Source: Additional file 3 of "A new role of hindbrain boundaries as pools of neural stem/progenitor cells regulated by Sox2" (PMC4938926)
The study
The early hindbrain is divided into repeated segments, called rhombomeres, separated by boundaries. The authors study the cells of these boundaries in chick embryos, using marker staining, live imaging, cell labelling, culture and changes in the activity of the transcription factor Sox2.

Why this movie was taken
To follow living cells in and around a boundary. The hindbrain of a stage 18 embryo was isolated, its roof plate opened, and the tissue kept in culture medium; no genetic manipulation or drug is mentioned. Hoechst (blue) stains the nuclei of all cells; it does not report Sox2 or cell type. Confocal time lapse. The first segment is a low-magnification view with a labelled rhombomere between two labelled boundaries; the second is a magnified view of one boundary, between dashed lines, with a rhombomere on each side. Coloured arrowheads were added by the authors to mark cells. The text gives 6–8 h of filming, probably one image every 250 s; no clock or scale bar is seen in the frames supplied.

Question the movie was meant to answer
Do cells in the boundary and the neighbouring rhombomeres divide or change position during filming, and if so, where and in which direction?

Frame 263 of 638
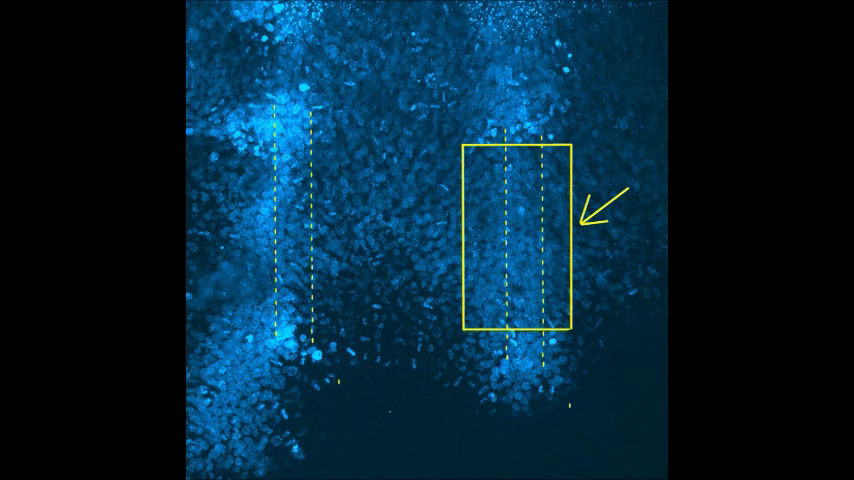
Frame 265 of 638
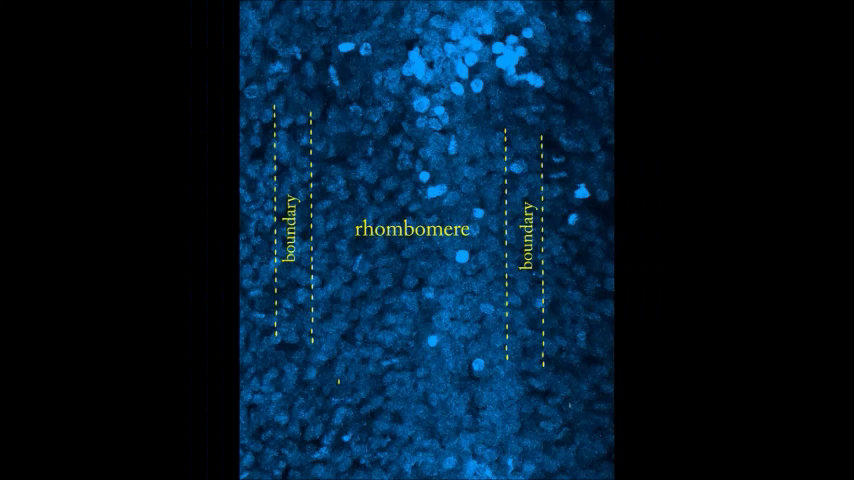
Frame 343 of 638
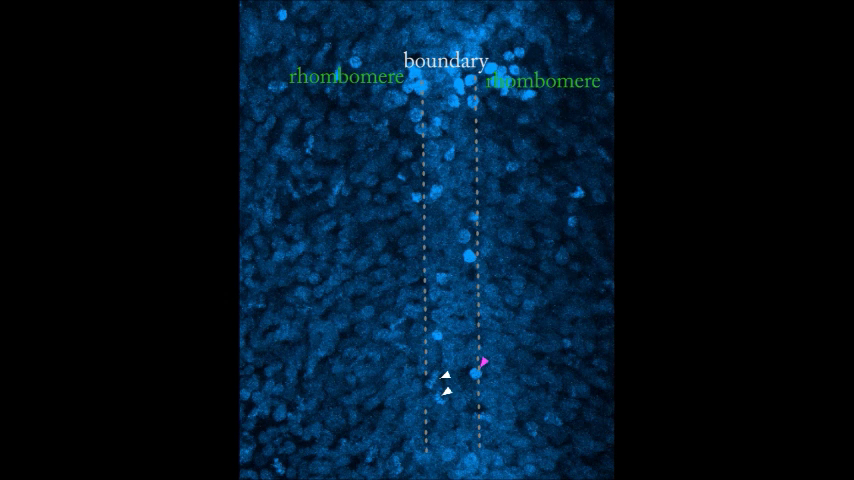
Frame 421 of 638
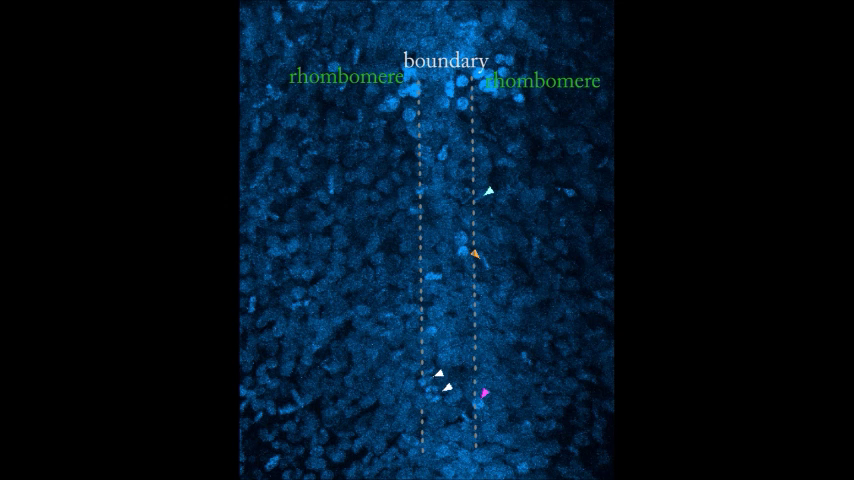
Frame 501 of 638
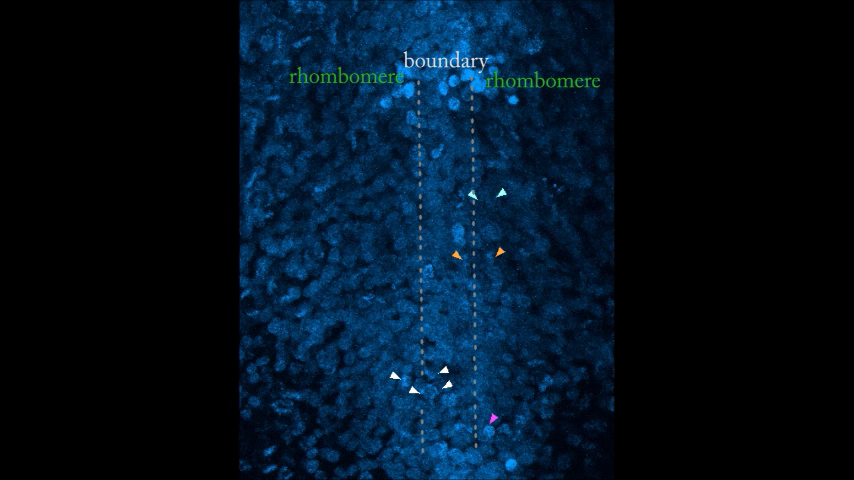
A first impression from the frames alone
Two neighbouring presumed metaphase plates turn repeatedly, and at one step swap orientations. Seen: two bars stay at nearly fixed positions while their angles change between sampled frames. One lies across the boundary axis (366), tilts one way (384), tilts the other way (401), lies along the axis (419-421), then lies across it again (436-454). Its neighbour lies across (366-384), along (401), across (419-421), along (436), then oblique (454). Between 421 and 436 the two exchange orientations. Known: metaphase spindles in neuroepithelia can rotate in the plane of the sheet before anaphase. Inference: the turning here is large, reversible and long-lasting, so it looks more like a search without a set axis than one alignment step. Opposite turning could mean mechanical coupling between rounded neighbours, but chance is quite possible with two cells and sparse frames. Neither plate was seen to split.

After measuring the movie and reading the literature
Turning chromosome plates divide; neighbours turn independently
In one chick hindbrain explant, two neighbouring dividing cells turned their chromosome plates back and forth for many images and then both divided, with no detectable link between their turning.

What cannot be tested comes first: this movie has no spindle label, cell outline, depth or clock. Whether the turning is flat in the sheet, what drives it and how long it lasts cannot be settled. The test for coupling was run and gave no support. The larger claim, that plates generally wander, failed in half of those measured.

A dividing cell gathers its chromosomes into a plate. The first reader saw two neighbouring plates turning back and forth and once exchanging directions. I found that pair about 48 pixels apart. The turning is real. Plate A, which is bright, changed by a median of 24 degrees per image over 15 steps; fainter plate B by 30 over 11. They turned through 384 and 414 degrees in total, for a net change of 12 and 78. Drift was under half a pixel per image. The exchange between 423 and 439 is visible, but in the image between them the plates were nearly parallel.

A control limits this. Among 38 ordinary elongated nuclei tracked the same way, the median step was 12 degrees, but 4 matched plate A, and 23% of their single steps reached 30 degrees. Long series are therefore more convincing than any one step.

One statement was wrong: both plates divide, B at images 469-477 and A at 483-491. Of seven plates inspected, four were seen to separate (A, B, C, G). D became a ring, F remained unsplit and E could not be followed. Rings in D and G mean that some plates tilt or are still loosely arranged.

Large reversals were seen in three of six usable plates (A, B, F), all in this explant; C, D and G turned much less, over fewer images. In Additional file 4 a presumed plate turned by only about 6 degrees per image, at an unstated interval. Additional file 5 could not be used.

Coupling: five steps opposite, five the same; overall p=0.12. A weak link could be missed.

The source paper's Fig. 3B shows stills of boundary cells dividing and moving, and I found no mention of plate or spindle rotation in the passages read. The nearest paper opened describes spindle rotation and oscillation before anaphase in frog epithelium; varying angles are reported in fly wing disc and rotation in neural organoids. Likely closer neuroepithelial papers could not be opened. This is a new example of known behaviour, of low to modest interest.

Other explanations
1. Neighbour mechanical coupling (about 3%). For: one exchange, 423 to 439. Against: 5 opposite and 5 same steps, angle p=0.12, A-B not exceptional among plate pairs. Low power, 10-12 images.
2. Turning in depth contributes much of the angle change (about 30%). For: ring views in D and G, broad view in A at 417. Against: A is mostly a sharp bar of about 16-20 px. Cannot be settled without z.
3. Different nuclei entering the section (about 3% for A, 10% for B). For: B is faint and touches a nucleus. Against: steady position, then daughters in place.
4. Filter noise inflating steps (about 15% as a contribution, mainly B and F). For: 23% of control steps reach 30 degrees. Against: A's bar is bright and its turns are visible by eye.
5. Slowed mitosis from Hoechst and laser light (about 35% as contributor). Untested; the cells do divide.
6. Drift or blended frames (under 2%): drift 0.2-0.4 px per image, last held frame used.

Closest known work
Nearest opened: PMC5839792 (passages), Xenopus embryonic epithelium: slow spindle rotation to the cell long axis, then oscillations, before anaphase. Same: planar spindle movement in a living vertebrate epithelium followed by division. Differs: frog, tubulin label, a directed rotation. Left as new: only that, in one chick rhombomere explant, 3 of 6 plates turned with large reversals.
PMC4958339 (opened, one abstract passage), fly wing disc: spindle angles vary widely in prometaphase and metaphase and do not predict division orientation. Differs: fly; the axis measured was not checked in the text.
PMC12179144 (opened, passages), cerebral organoid radial glia at 5-min intervals: spindle rotation rate measured, raised by Hedgehog agonist. Differs: angle to the apical surface.
PMC11165716 (not opened, abstract), fly: tissue stress reorients division in metaphase.
Peyre 2011 and Adams 1996 (cited in PMC5839792) are likely closer, being on neuroepithelium as I recall; not found or opened, so they may remove what is left as new.

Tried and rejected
Regionprops angles failed for B, which merges with a touching nucleus; they agree with the rod filter for bright A. Lag scan A-B: no clear peak (+0.33 at lag 3, n=10). The other 20 plate pairs ranged from -0.44 to +0.58 on 3-13 images. Plate E dropped: its track jumps between two plates. An earlier draft said turning continues up to anaphase and that two or three other plates turn and split; counting showed C and G split, D does not visibly, F stays unsplit, and C and G turn modestly. Upper-rhombomere plates were rejected as the reader's pair because the angles do not match.

